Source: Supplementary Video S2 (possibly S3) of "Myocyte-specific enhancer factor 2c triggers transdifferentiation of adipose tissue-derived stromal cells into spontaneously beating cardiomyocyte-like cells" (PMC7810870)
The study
The authors isolate the stromal vascular fraction, a mixed cell population, from the inguinal subcutaneous fat of adult C57BL/6J mice. They grow it on uncoated plastic in a minimal growth medium (IMDM, 10% serum, glutamine, antibiotics, 2-mercaptoethanol) and follow what the cells become over about four weeks.

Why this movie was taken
It is part of the basic description of the untreated primary culture at successive days. The cells are not passaged and no inducing growth factors or cytokines are added. It is a single-panel, greyscale phase-contrast view of living cells, with no fluorescent marker; bright and dark tones reflect optical differences, not a specific molecule. There are 203 frames. The frame interval, playback speed and scale are not given for this file.

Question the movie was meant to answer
What do the cells look like at this stage, and do any of them change shape or move over the recording; if so, which ones and in what pattern?

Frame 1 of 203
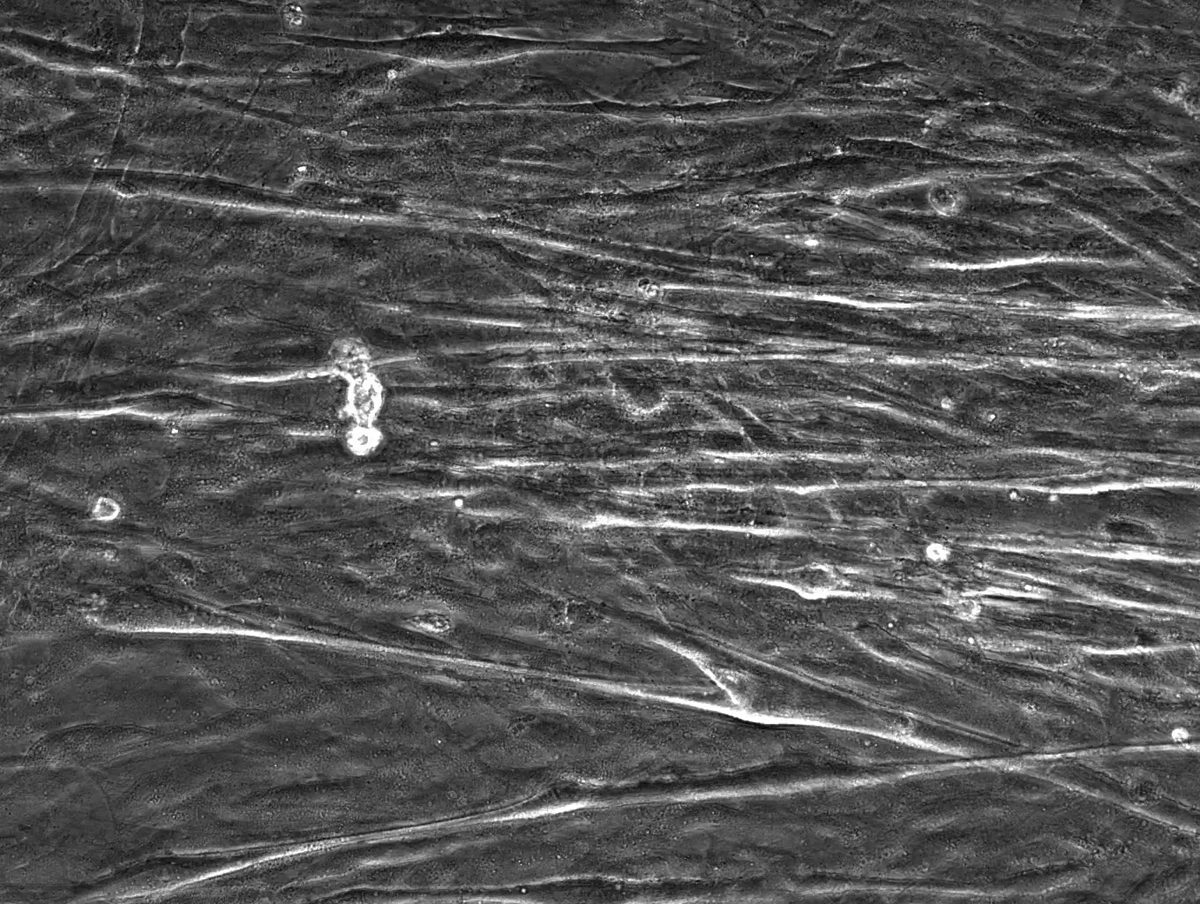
The stromal vascular fraction is what remains of fat once the adipocytes are removed: mesenchymal progenitors and fibroblasts, pericytes and smooth muscle cells, endothelial cells and resident immune cells. On plastic in serum, the adherent stromal cells normally take over, spreading, dividing and laying down matrix until they crowd and align with their neighbours. With no inducing factors added, whatever the cells become reflects their own potential plus signals from serum and one another. In other work, such cultures have sometimes yielded spontaneously contracting muscle-like cells, so the test is whether any cells here shorten or move, and whether they do so singly or together.

The culture is now a mature, confluent sheet. Flat, granular stromal cells cover the plastic, and over them run long, slender, phase-bright cells or bundles, mostly parallel, with some crossing obliquely, which suggests more than one layer. Their length and alignment would suit crowded fibroblasts, smooth muscle-like cells or myotubes; I see no clear striations or rows of nuclei to decide between these. One thick process forks, probably where cells meet. A few rounded, refractile cells, including a short chain, sit on the sheet and could be loosely attached, dividing or dying. A single frame cannot show contraction.

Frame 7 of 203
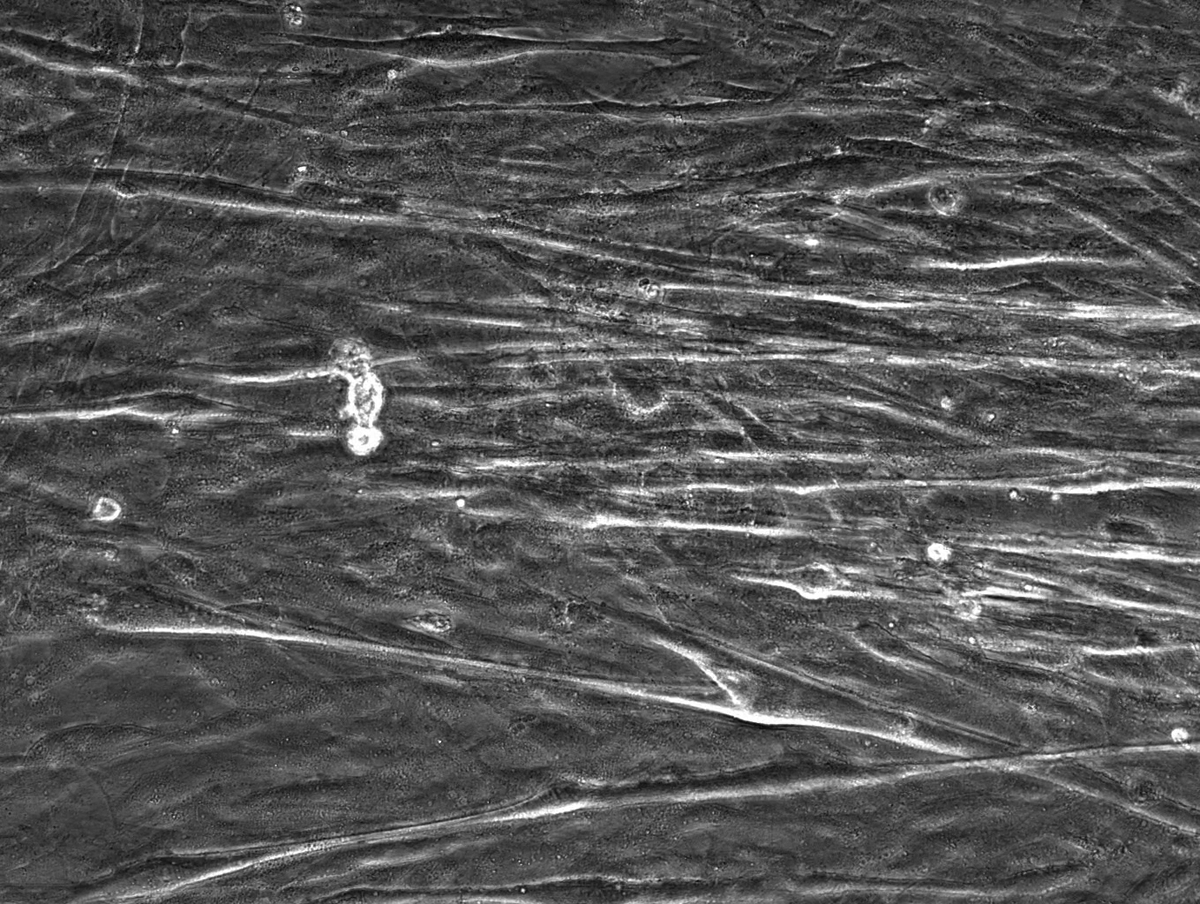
Several groups of cells are already contracting, each on its own schedule. The forked process and the long cells it crosses slide slowly apart, then between frames 3 and 4 jerk together: the fork is pulled toward the crossing while the arm beyond it moves to meet it. The long cell with a slightly uneven edge in the aligned group shortens by frame 7, lifting a small fold and dragging the refractile bodies along its line. The slanting cells next to it, on the side away from the fork, shorten at about frames 4 to 6, and the cells around the bright rounded cell shorten at about 3 and again at 7. The oblique cells farthest from the fork contract once at frame 3 and then lengthen steadily.

A jerk of one frame followed by slower return, with two ends drawn toward each other, is what excitable, muscle-like cells do: probably a calcium rise engages actomyosin at once and elastic matrix and adhesions restore the length. The movements are small, but the flat sheet beyond the oblique cells on the chain's side stays still, so this is not the stage.

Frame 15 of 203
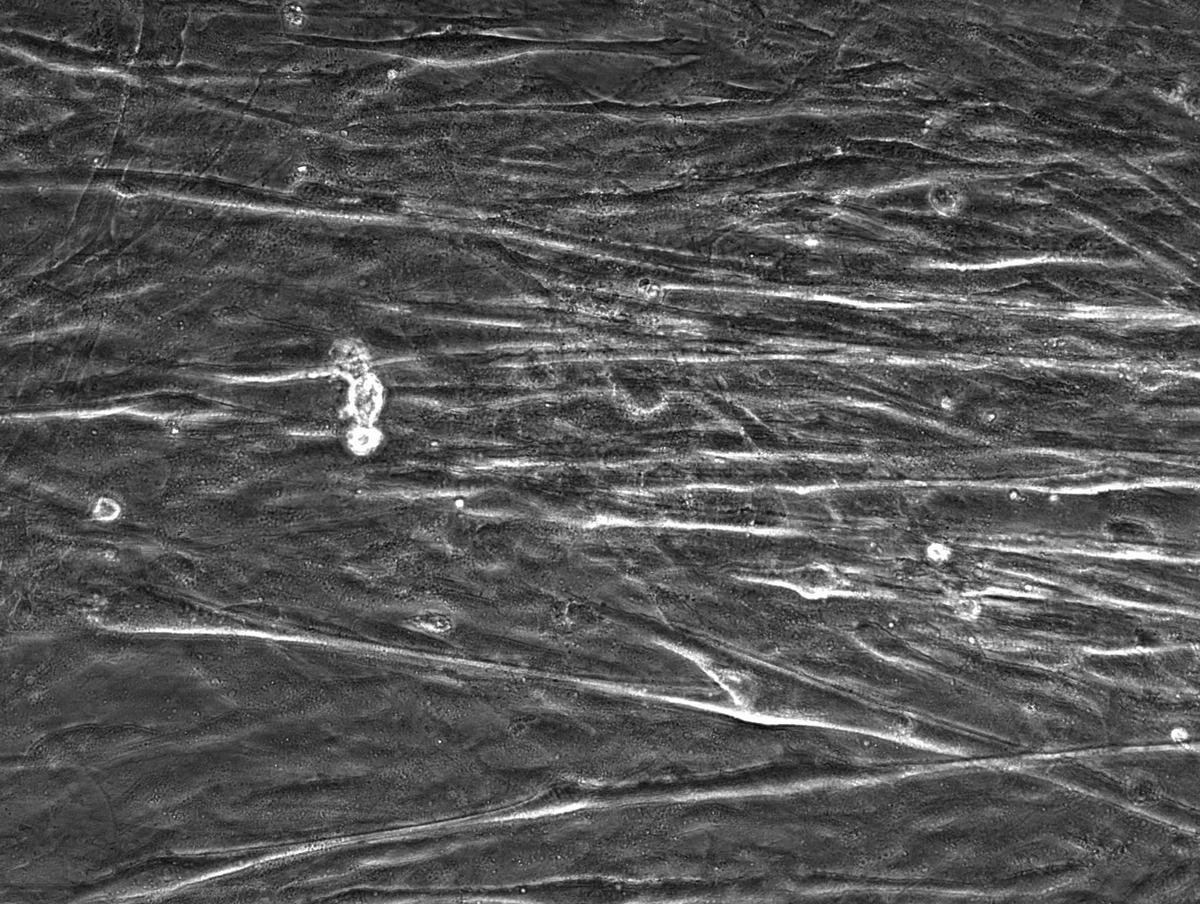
The contractions continue and, near frames 11 and 12, fall almost together. The forked cells jerk inward at frames 8, 11 and 15, sliding back in between. The folding cell of the aligned group releases after its first shortening, shortens again at 11 to 12, and is relaxed by 15, while the slanting cells beside it shorten at 12 and the cells around the bright rounded cell at 11. The oblique cells behave differently: having missed beats, they keep lengthening until frame 10 and then snap short in one frame step, and the slender process that leads to the rounded chain snaps with them, far across the culture.

The long stretch before that snap suggests the oblique cells normally hold part of their tension from beat to beat and lose it only when an activation fails. Their exact agreement with the distant process means force, excitation or both run along that path. One near-coincidence of all the groups does not show a common trigger, because each repeats so often that overlaps are expected.

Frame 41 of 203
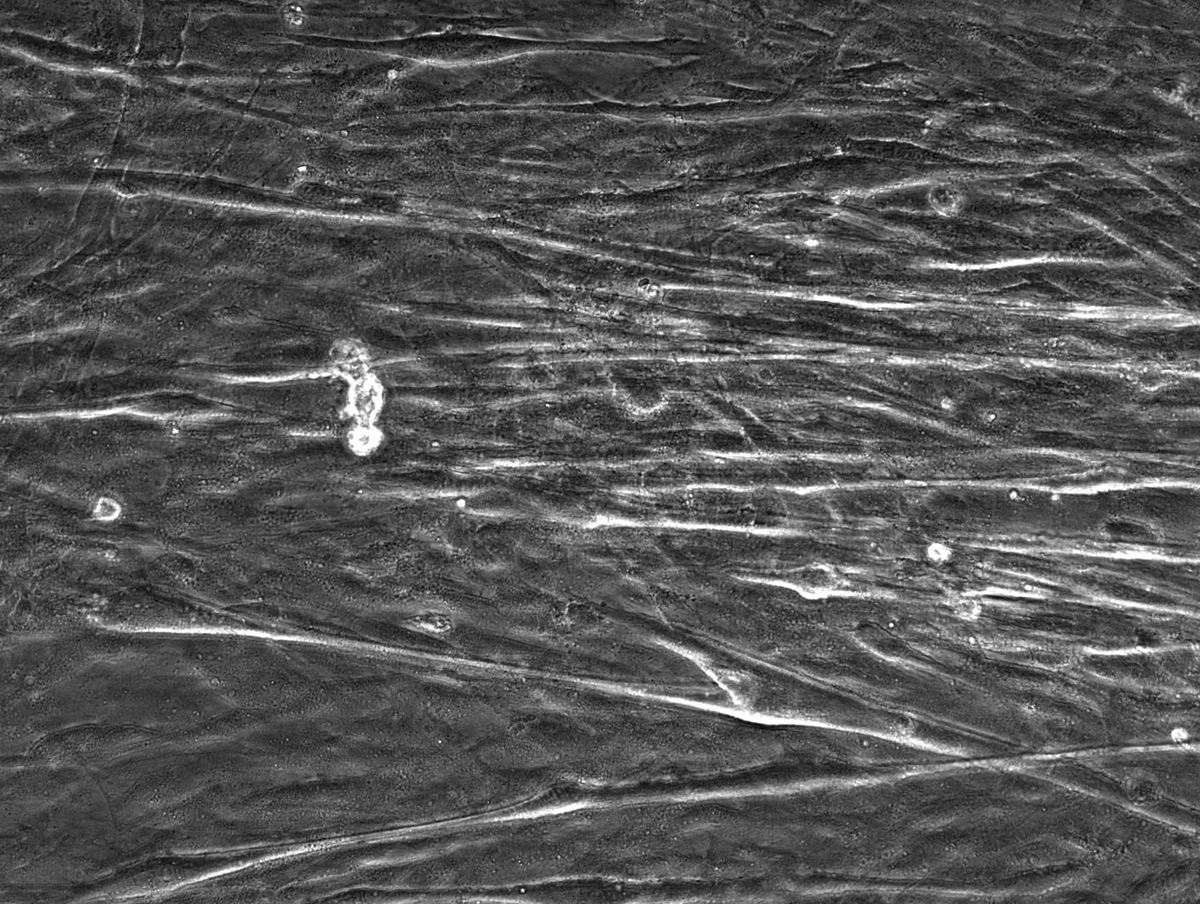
At least five groups of cells are now beating repeatedly at different rates. The folding cell of the aligned group shortens four times, near frames 17, 26, 34 and 41, so the fold seen at the end is the latest of a series with 7 to 9 frames between beats. The slanting cells beside it keep a similar pace, near 21, 29 and 37, but out of step with it. The oblique cells and the cells around the bright rounded cell are faster, about every 4 frames, and the forked cells jerk inward about every 4 to 6. The process leading to the rounded chain follows the oblique cells beat for beat.

Different rates in cells lying side by side argue for several separate pacemakers, not one wave through the sheet. Between beats each group returns nearly to its earlier length, so the cells are not crawling or compacting matrix. In other mouse adipose stromal cultures, thick elongated multinucleate cells beat spontaneously, partly in synchrony, and stop when external calcium is removed (PMC4206990). A related, calcium-dependent mechanism is likely here but is not reported by this view.

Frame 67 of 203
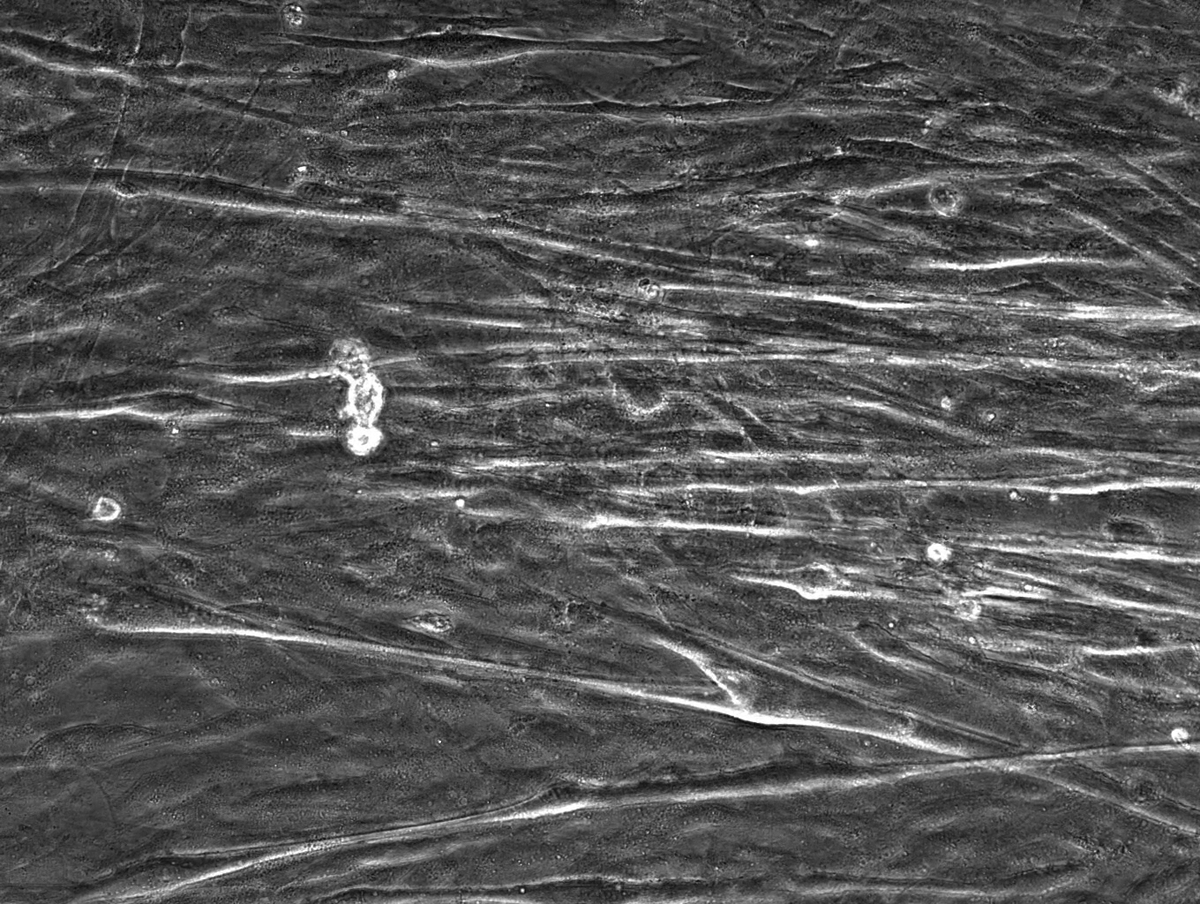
The folding cell does not relax once, slowly, over this interval; it beats. It releases the earlier shortening by about frame 43, shortens again near 46, 54, 61 and 65, and is relaxed at 67. Each shortening takes one or two frame steps and each release about as long. The slanting cells beside it beat near 46, 54 and 61 and start again at about 66, for a while in step with the folding cell. The oblique cells contract about every 3 to 4 frames, the cells around the bright rounded cell about every 4, and the forked cells five times before a missed beat lets them slide far apart by 64.

Two neighbours that fall into step and then separate fit oscillators of similar period drifting past each other, though a loose coupling that sometimes captures the beat is also possible. The fork's extra lengthening when a beat is missed supports active tension being renewed at each beat and lost passively: stretched adhesions and matrix pull the cells back out.

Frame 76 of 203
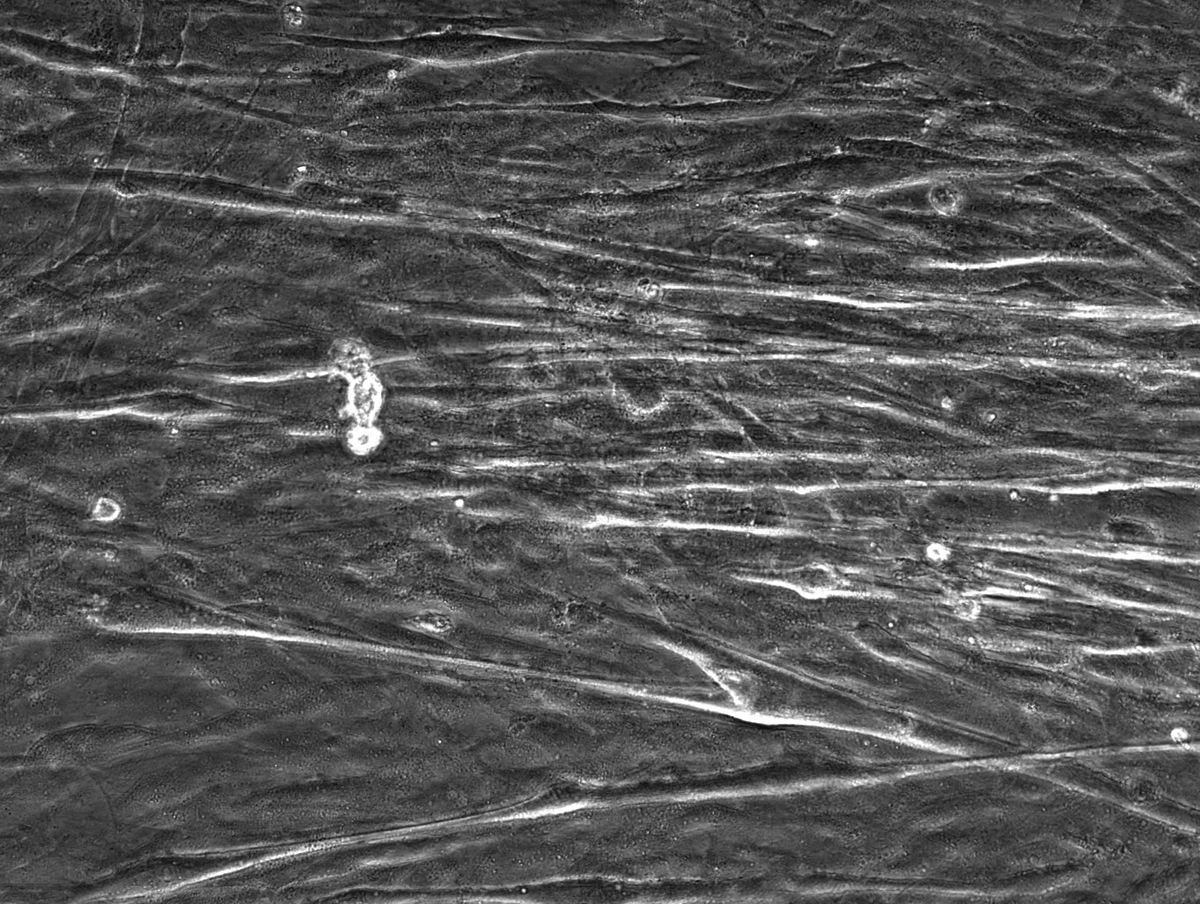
The folding cell shortens twice, strongly at frame 70 and more weakly at 74, and by 76 its edge is again close to its relaxed outline. The slanting cells beside it shorten once, near 74, and the forked cells jerk inward at about 68, 73 and 76. The oblique cells now beat irregularly. They miss activations and lengthen until frame 70, snap short by 72, then lengthen again to an even greater extent by 76, and the process leading to the rounded chain is drawn out in the same way. The cells around the bright rounded cell meanwhile shorten at 70 and 74.

The oblique cells fall silent while the other groups continue, so a fall in medium, temperature or general excitability cannot explain it. Their own pacemaker may be skipping, or the impulse may fail before it reaches them; force or calcium recording would be needed to choose. The unequal strength of the folding cell's two beats, the second coming only about 4 frames after the first, would fit incomplete recovery of its calcium stores, but that is a guess.

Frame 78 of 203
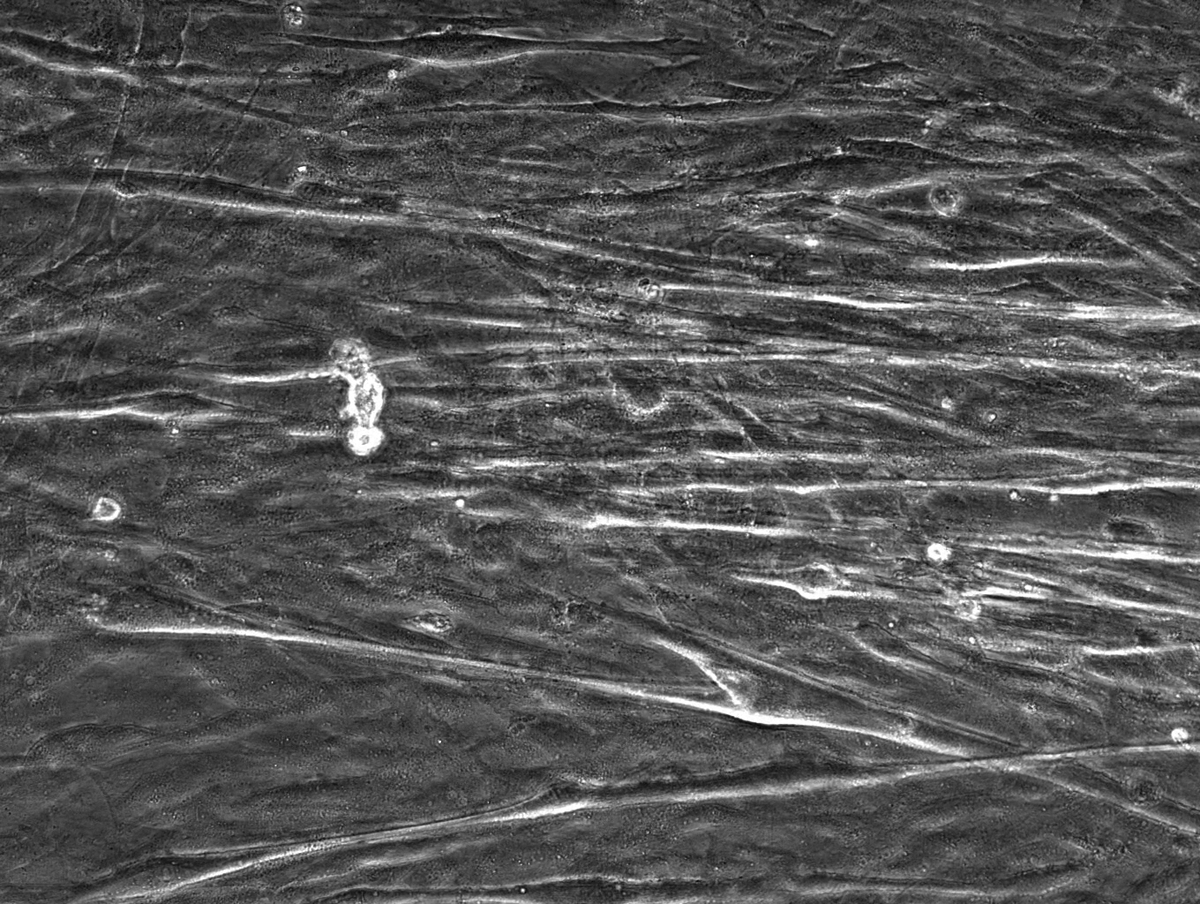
The oblique cells end their long pause here, snapping short between frames 76 and 78, and the slender process leading to the rounded chain is pulled back with them. The cells around the bright rounded cell shorten at about 77, while the forked cells let go of their last contraction and slide apart. The folding cell of the aligned group and the slanting cells beside it are at rest, so they are between beats and not holding tension.

Across two frame steps, then, one group contracts, another relaxes and two rest. That confirms separate timing within one sheet. The quick recovery of the oblique cells after a missed series of beats shows that they had not lost the ability to contract; only their activation had lapsed.

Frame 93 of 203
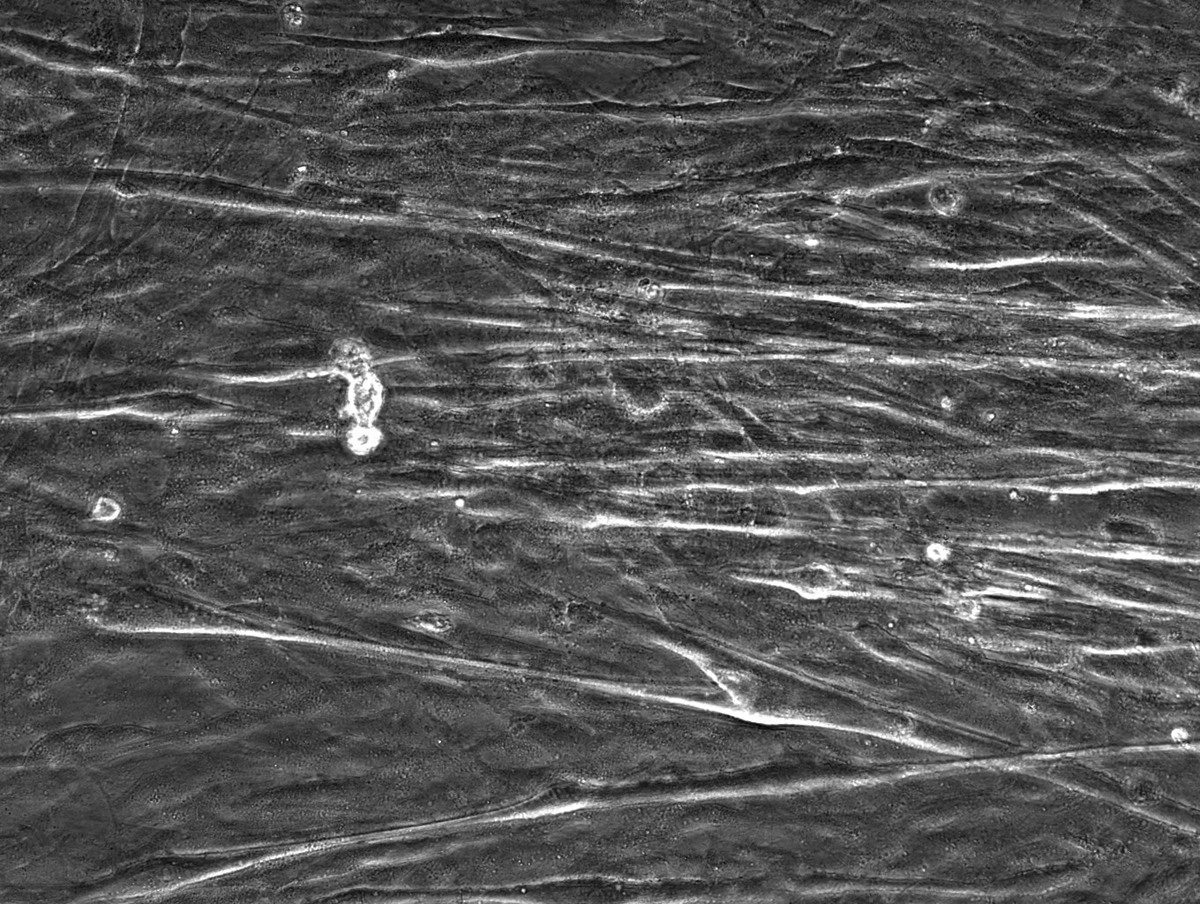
All five groups keep contracting, with their timing changing independently. The folding cell shortens near frames 83, 87 and 92 and is relaxed again at 93. The forked cells jerk inward near 80, 86, 89 and 92, and the cells around the bright rounded cell shorten near 82, 86, 89 and 91. The oblique cells beat at 82, 86, 88 and 90, then stop and begin to lengthen. The slanting cells make the longest pause so far: after a beat near 81 they rest, fully extended, until a sharp shortening at 92.

A pause of about 11 frames, against the usual 7 or so, followed by a normal beat suggests that the slanting cells missed an activation and did not tire. The neighbouring folding cell beats through that silence, so mechanical pull from a neighbour is not enough to make them fire. Each group seems to set its own rate, probably from a local pacemaker cell, although calcium and membrane potential are not visible here.

